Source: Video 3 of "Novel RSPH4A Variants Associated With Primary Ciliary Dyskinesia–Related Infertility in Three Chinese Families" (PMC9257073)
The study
The authors examine three unrelated Chinese families with primary ciliary dyskinesia and variants in RSPH4A, a gene for a radial spoke head component of motile cilia. They use sequencing, high-speed video of nasal cilia, semen analysis and immunofluorescence.

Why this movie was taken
It is the healthy comparison for videos of patients' nasal cilia. The patients' nasal brush samples were suspended in Medium 199 and strips of ciliated epithelium were imaged on an upright microscope with a ×40 objective at room temperature; the control was presumably handled the same way. Greyscale transmitted light, no fluorescent marker, single panel. Strips were filmed from the side or from above; the view here is not stated. The method gives recording at 500 frames per second and review at 50, but the file has many repeated frames, so its exact timing is uncertain. No scale bar or clock.

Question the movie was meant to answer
How do the nasal cilia of a healthy person move, in pattern and in rate?

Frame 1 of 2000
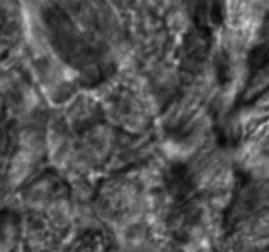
This is a sheet of human nasal epithelium, probably seen largely from above: polygonal cell outlines with granular interiors are packed edge to edge, and fine parallel streaks on the right-hand cells are probably bundles of cilia lying over at an angle. Refraction alone makes the contrast, so cilia show best where many align.

In airway epithelium generally, each multiciliated cell carries a couple of hundred motile cilia, interspersed with mucus-secreting goblet cells. Dynein arms on the nine outer doublets burn ATP to slide neighbouring doublets, and radial spokes relay signals from the central pair so that sliding switches sides in a planar stroke: a stiff forward sweep, then a curled recovery close to the surface. RSPH4A helps build the spoke head; without it, cilia in other studies often lose that plane and rotate, or beat stiffly, and mucus clearance suffers. This presumed healthy control asks what intact spokes deliver, in pattern and rate.

For now, the streaks within each patch share a direction, as expected if neighbouring cilia are aligned, although the direction differs somewhat between patches. One frame cannot show whether they are beating, at which stroke phase, or how fast; the uncertain timing will also limit any frequency estimate.

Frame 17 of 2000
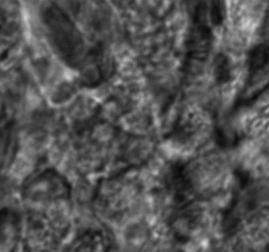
The cilia on the right-hand cells are moving, which supports the earlier reading of the streaks as cilia lying over. In the patch beside the central bright junction, the patch below it and the one at the far right, long parallel streaks break into short segments and then grains, while nearby cell borders hold their place and sharpness. A drift of tissue or focus therefore explains this poorly. More likely, shafts that were seen lengthwise have swung upright and are now viewed nearly end-on, as dynein-driven sliding bends the axonemes.

The three patches lose their streaks over overlapping frames, the junction patch being granular by about frame 13 and the patch below lagging slightly. One such overlap does not show that the cells are coupled or share a rhythm. The dark upper-left cell is not inert either: the shading across its interior switches within about 12 frames while its outline holds, although no cilia are resolved there. The streaks have not returned, so this is only part of a beat. Whether it is the forward sweep or the recovery, and whether the stroke is planar, cannot be told yet, and no frequency can be given.

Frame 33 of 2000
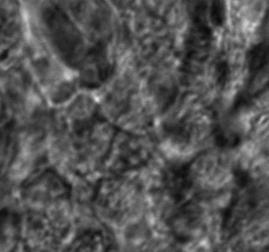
The cilia beside the central junction are tilting over again, so they probably continue into the next part of the beat. Their grains give way to a short curved segment, then to several parallel oblique streaks, as expected when near-upright shafts bend and lie lengthwise to the view. The curve could be a bent axoneme, but overlapping cilia could also produce it, so it does not identify a recovery stroke. Short oblique streaks also return in the far-right patch, while the patch below stays mostly granular. The neighbours are therefore only loosely in step, perhaps from a phase lag, different rates or different orientations; a travelling wave is not shown.

In the central cells, the texture over the junctions shifts and dark borders emerge, probably because cilia have swept off them. The cells at upper left keep their outlines, which argues against a general focus change. A full cycle is still not established, so no rate can be given.

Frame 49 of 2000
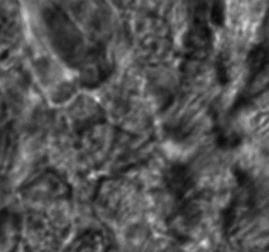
The cilia on the right-hand cells continue over until many lie lengthwise to the view again, so the dynein-driven bend now extends along more of each bundle. Beside the central junction, the short streaks lengthen into long parallel ones, fully formed by about frame 41 and held to frame 49. The patch below, granular before, follows with fine oblique streaks that spread across its upper edge, and the lower far-right cells become streaked too. The cell below and left of the junction also lays its cilia over as oblique streaks by frame 49. This order fits a phase lag between neighbours, although differences in ciliary orientation could mimic it.

Beside the junction, the streaks return along much the same axis as at the start, and no streaks along another axis appear in between. The return alone says little, since any regular beat repeats itself, but the lack of a second axis suits a to-and-fro stroke, the kind intact radial spokes should support, better than a wide rotation. It does not prove planarity. Since a streak does not show which way a cilium leans, streak to grain to streak could still be a whole beat or only half of one.

In the central cells, the vertical dark border fades beneath oblique texture, probably because cilia have swept back over it. The shading inside the dark upper-left cell drifts only slowly over these frames.

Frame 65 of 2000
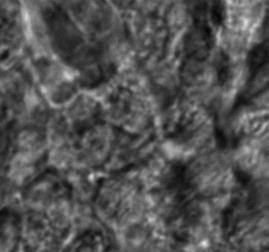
The cilia beside the central junction repeat the change they made at the start: their long parallel streaks break into short segments and then coarse grains, as expected if the shafts swing upright again and are seen nearly end-on. This recurrence supports sustained beating driven by alternating dynein activity, rather than a single drift. The sequence recurs about every 52 file frames, but that could be a whole or half beat, and the uncertain timing rules out a firm rate in hertz. Streaks break up within about 12 to 16 frames, the grains last about 12 to 16, and the streaks then re-form in about 12 to 16, so the two transitions take similar times and give no sign of unequal stroke speeds.

The patch below stays obliquely streaked, which strengthens the case that neighbours are out of phase. The cell left of the junction becomes coarsely granular, so its cilia have probably risen too. The cell below and left of the junction, by contrast, keeps the oblique streaks it formed by frame 49, so its cilia are still lying over while its junction neighbour's have risen.

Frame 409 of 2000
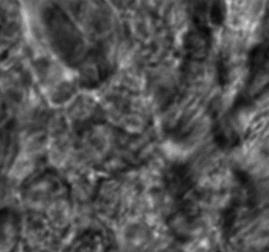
The cilia beside the central junction are still beating many strokes later, with much the same pattern, so dynein switching has stayed regular. Their shafts again pass from long parallel streaks to grains and back about every 52 file frames, as at the start. The patch resembles itself at least as well after one such interval as after two, so each interval is probably a whole beat, in which the cilia lie lengthwise to the view once and are seen nearly end-on once; half-beats leaning opposite ways should make alternate intervals differ. No streaks appear along another axis in between. That favours a stable stroke plane, as intact spoke heads should allow, though it does not prove planarity. Hertz remain unavailable.

The streaks break up over about 16 to 20 frames, the grains persist for about 16, and the streaks re-form over about 16, so neither transition is clearly faster.

The patch below again holds its streaks while its neighbour is granular, then turns granular as that neighbour's streaks return. Its own beat is longer, however, about 59 frames, so it has slipped by roughly one beat against its neighbour and the repeated arrangement is no sign of a locked lag. The cell borders hold their places. Inside the dark upper-left cell, a quick switch of shading and a slow return recur about every 92 to 95 frames, so cilia probably beat on it or over it, unresolved.

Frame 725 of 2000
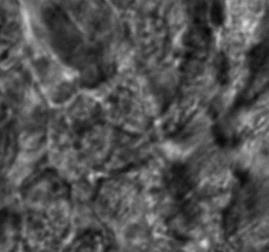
The tissue has kept the same beating state over many further strokes, so the axonemes are evidently still supplied with ATP and switching sides steadily. Beside the central junction, the cilia again go from long streaks to segments, grains and back along the same axis, still repeating about every 52 file frames, so there is no sign of slowing. The streaks break up and re-form over about 16 to 20 frames each, which gives no support to unequal stroke speeds.

The cell immediately up and left of the junction is clearly active too: it is coarsely mottled as its neighbour's streaks break up, then smoother, with a sharper lower border, while the neighbour re-forms its streaks. Its cilia are probably sweeping over that border. They beat about every 64 frames, a quarter slower than the junction cilia, so this arrangement is a passing one rather than a fixed phase offset. Cell outlines remain in place, so beating is not visibly shifting the sheet. The dark upper-left cell keeps its outline, but its interior still switches shading about every 95 frames, a slower rhythm than either of these neighbours.

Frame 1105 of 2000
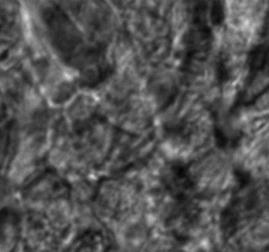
The epithelium is still in the same beating state many strokes later: cell outlines hold, and cilia beside the central junction cycle between grains and long streaks about every 52 file frames, exactly as early in the recording. There is therefore no sign of ATP depletion or fatigue. The dark upper-left cell's interior keeps its slower rhythm.

The cell below and left of the junction reveals its own rhythm. Its cilia show oblique streaks while the right-hand neighbour is granular, turn coarsely granular when that neighbour is fully streaked, then streak again as it becomes granular. The cell above and left is coarsest during the neighbour's late streaked phase. These near-opposite appearances are momentary, because both left-hand cells beat about every 65 frames against the junction cell's 52. Their phase against it therefore slips by a whole beat roughly every 250 frames, which shows that coupling through the fluid is too weak to bring these cells to one rate.

The right and lower-left cells' streak axes lie within about 16 degrees of each other, as expected if basal bodies are roughly aligned by planar polarity. Aligned strokes at unequal phases could sustain mucus flow, but transport is not shown.

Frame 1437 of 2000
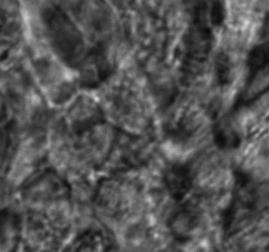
The epithelium is still beating with no visible decline, as expected if dynein remains supplied with ATP. Cilia beside the central junction break from streaks into grains, re-form streaks along the same axis and begin breaking again after about 52 file frames. The sheet's outlines stay still, while the dark upper-left cell's interior goes on switching at its own slow rhythm.

The lower-left cell has slipped to another phase against its neighbour. Its streaks now overlap its right-hand neighbour's late streaked phase and outlast them, then turn to coarse grains as that neighbour's streaks re-form. At the neighbour's next breakup, they have not clearly returned. This is what the two cells' unequal rates, about 65 and 52 frames per beat, should produce, although changing tilt or focus could also hide streaks.

The cell above and left is coarse during breakup and smoother while the neighbour re-forms its streaks, so it remains active. In the zebrafish nose too, beat frequency varies in patches and cilia synchronise only locally (PMC9940908), and local order suffices for pumping in models. Such imperfect synchrony is therefore compatible with clearance, which is not shown here.

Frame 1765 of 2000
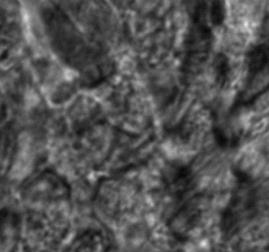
The epithelium keeps beating as before, so the dyneins still have ATP and still switch regularly this late in the recording. Beside the central junction, the cilia go from grains to long streaks along the familiar axis and back to grains in about 52 file frames, unchanged from the start.

Timing between cells has shifted again. The lower-left cell's cilia now lie in long oblique streaks while the right-hand neighbour is granular, and become coarse, baring a dark border, while that neighbour is streaked. The near-opposite relation seen at frame 1105 is therefore back, as expected when two cells with different rates pass through every relative phase in turn. The cell above and left is now coarsest in the neighbour's granular phase, not in its late streaked phase as at frame 1105, for the same reason. Each cell's own rhythm stays steady; only the relation between them wanders.

Currently, streaks re-form beside the junction while cilia farther right remain granular, suggesting a phase gradient within that patch, though differing tilts could mimic it.

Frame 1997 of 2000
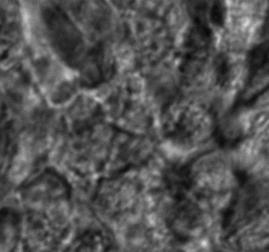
The epithelium ends the recording still beating regularly, with no sign of ATP running out. The cilia beside the central junction break from streaks into grains, re-form streaks along the same axis and are granular again after about 48 to 52 file frames, as in earlier cycles. The last breakup and re-formation take similar times, about 12 to 16 frames each, and over the whole recording neither is faster, so these cilia show no unequal stroke speeds.

The patch below is streaked while the junction cilia are granular, then granular and baring its curved border as they finish their streaks, much as early in the movie. This is a recurrence rather than a held offset: its slower beat has slipped about five whole beats against the junction cilia in between. The lower-left cell, slower again, has slipped about nine, and its streaks now largely overlap theirs.

The pattern is sustained beating with a persistent axis, and each cell keeps its own rate. That is compatible with intact spokes, though planarity and hertz remain undetermined. The dark upper-left cell is not still: its interior switches shading quickly and returns slowly about 21 times in the recording, and fine lines come and go at its lower end. These could be its own cilia out of focus or a neighbour's cilia lying over it.

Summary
This presumed healthy nasal epithelium beats continuously throughout, powered by dynein sliding that switches sides rhythmically within each axoneme. Beside the central junction, cilia lie over as parallel streaks (frame 1), rise nearly end-on as grains (frame 17), lie over along the same axis (frame 49) and break up again by frame 65. That alternation recurs about every 51 to 52 file frames from start to end (39 times), without slowing. The patch resembles itself at least as well after one interval as after two, so each is probably a whole beat.

Each cell, or small group of cells, keeps its own rate. Per 2000 frames the cilia beat about 39 times beside the junction, 34 in the patch below, 31 and 30 in the cells above-left and lower-left, and 27 at the far right. The dark upper-left cell shows 21 cycles and the dark border near the far-right cilia 18. The far-right border is therefore no guide to the junction's beat. Because rates differ, relative phase slips continuously: about five beats for the patch below and nine for the lower-left cell. Similar arrangements at 65, 409 and 1997 are recurrences rather than a held offset. The cell outlines hold throughout.

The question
Partly answered. In pattern, the cilia beat steadily along a persistent axis. Beside the junction, the streak axis stays within about 8 degrees through the whole beat, whereas in two patches of a companion movie (Video1, presumably a patient) it swings about 25 to 30 degrees. This is compatible with a planar stroke and working radial spokes; RSPH4A defects give a rotational beat in top view (PMC11011699). Single shafts are not traced from base to tip, so planarity, amplitude and effective direction remain unproven.

In rate, if the file's frames are 1/500 s apart, the junction cilia beat at about 9.8 Hz, most other patches at 7 to 8.5 Hz and the slowest at 4.5 to 5 Hz. Healthy Chinese adults average 9.5 Hz (5th to 95th percentile 5.4 to 11.9; PMC7545929), so this timing is plausible. If each image were shown twice on top of that, the junction would run near 20 Hz, which is unlikely. The rate stays provisional. The companion movies show about 22 and 42 cycles per 2000 frames, one below and one above the junction's rate, so these movies do not separate patient from control by rate alone.

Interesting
1. Cells differ in rate rather than just lag, in patches about the size of one or a few cells. Fluid coupling is evidently too weak to bring them to one frequency, although the above-left and lower-left cells, with nearly equal rates, stay within about a third of a beat of each other from frame 600 onward. Frequency patches with only local synchrony also occur in the zebrafish nose, where thicker medium enlarges them (PMC9940908). Video1, by contrast, beats at nearly one rate across its field. Confidence in the differing rates is high; their cause is open and could be ATP, calcium, cilium length or brushing damage. Calcium imaging with frequency maps, before and after raising viscosity, would test it.

2. Stroke asymmetry depends on the place. Beside the junction, streaks break up and re-form at equal speeds, but the dark upper-left cell switches quickly and returns slowly, and the far-right border shows a weaker asymmetry. This could reflect unequal effective and recovery strokes. Confidence is low to moderate: several patches jump together around frames 105 to 109, so a few images may be missing, and cilia crossing the view could mimic it. Tracking single cilia in side view, with beads showing flow, would test it.

3. The dark upper-left cell has a rhythm of about 95 frames, unlike the faster cells beside it. It may carry slow cilia held out of focus, or be a secretory cell under a neighbour's cilia. Confidence in the rhythm is high, in its identity low. A focus series, then staining for acetylated tubulin and MUC5AC, would distinguish these.

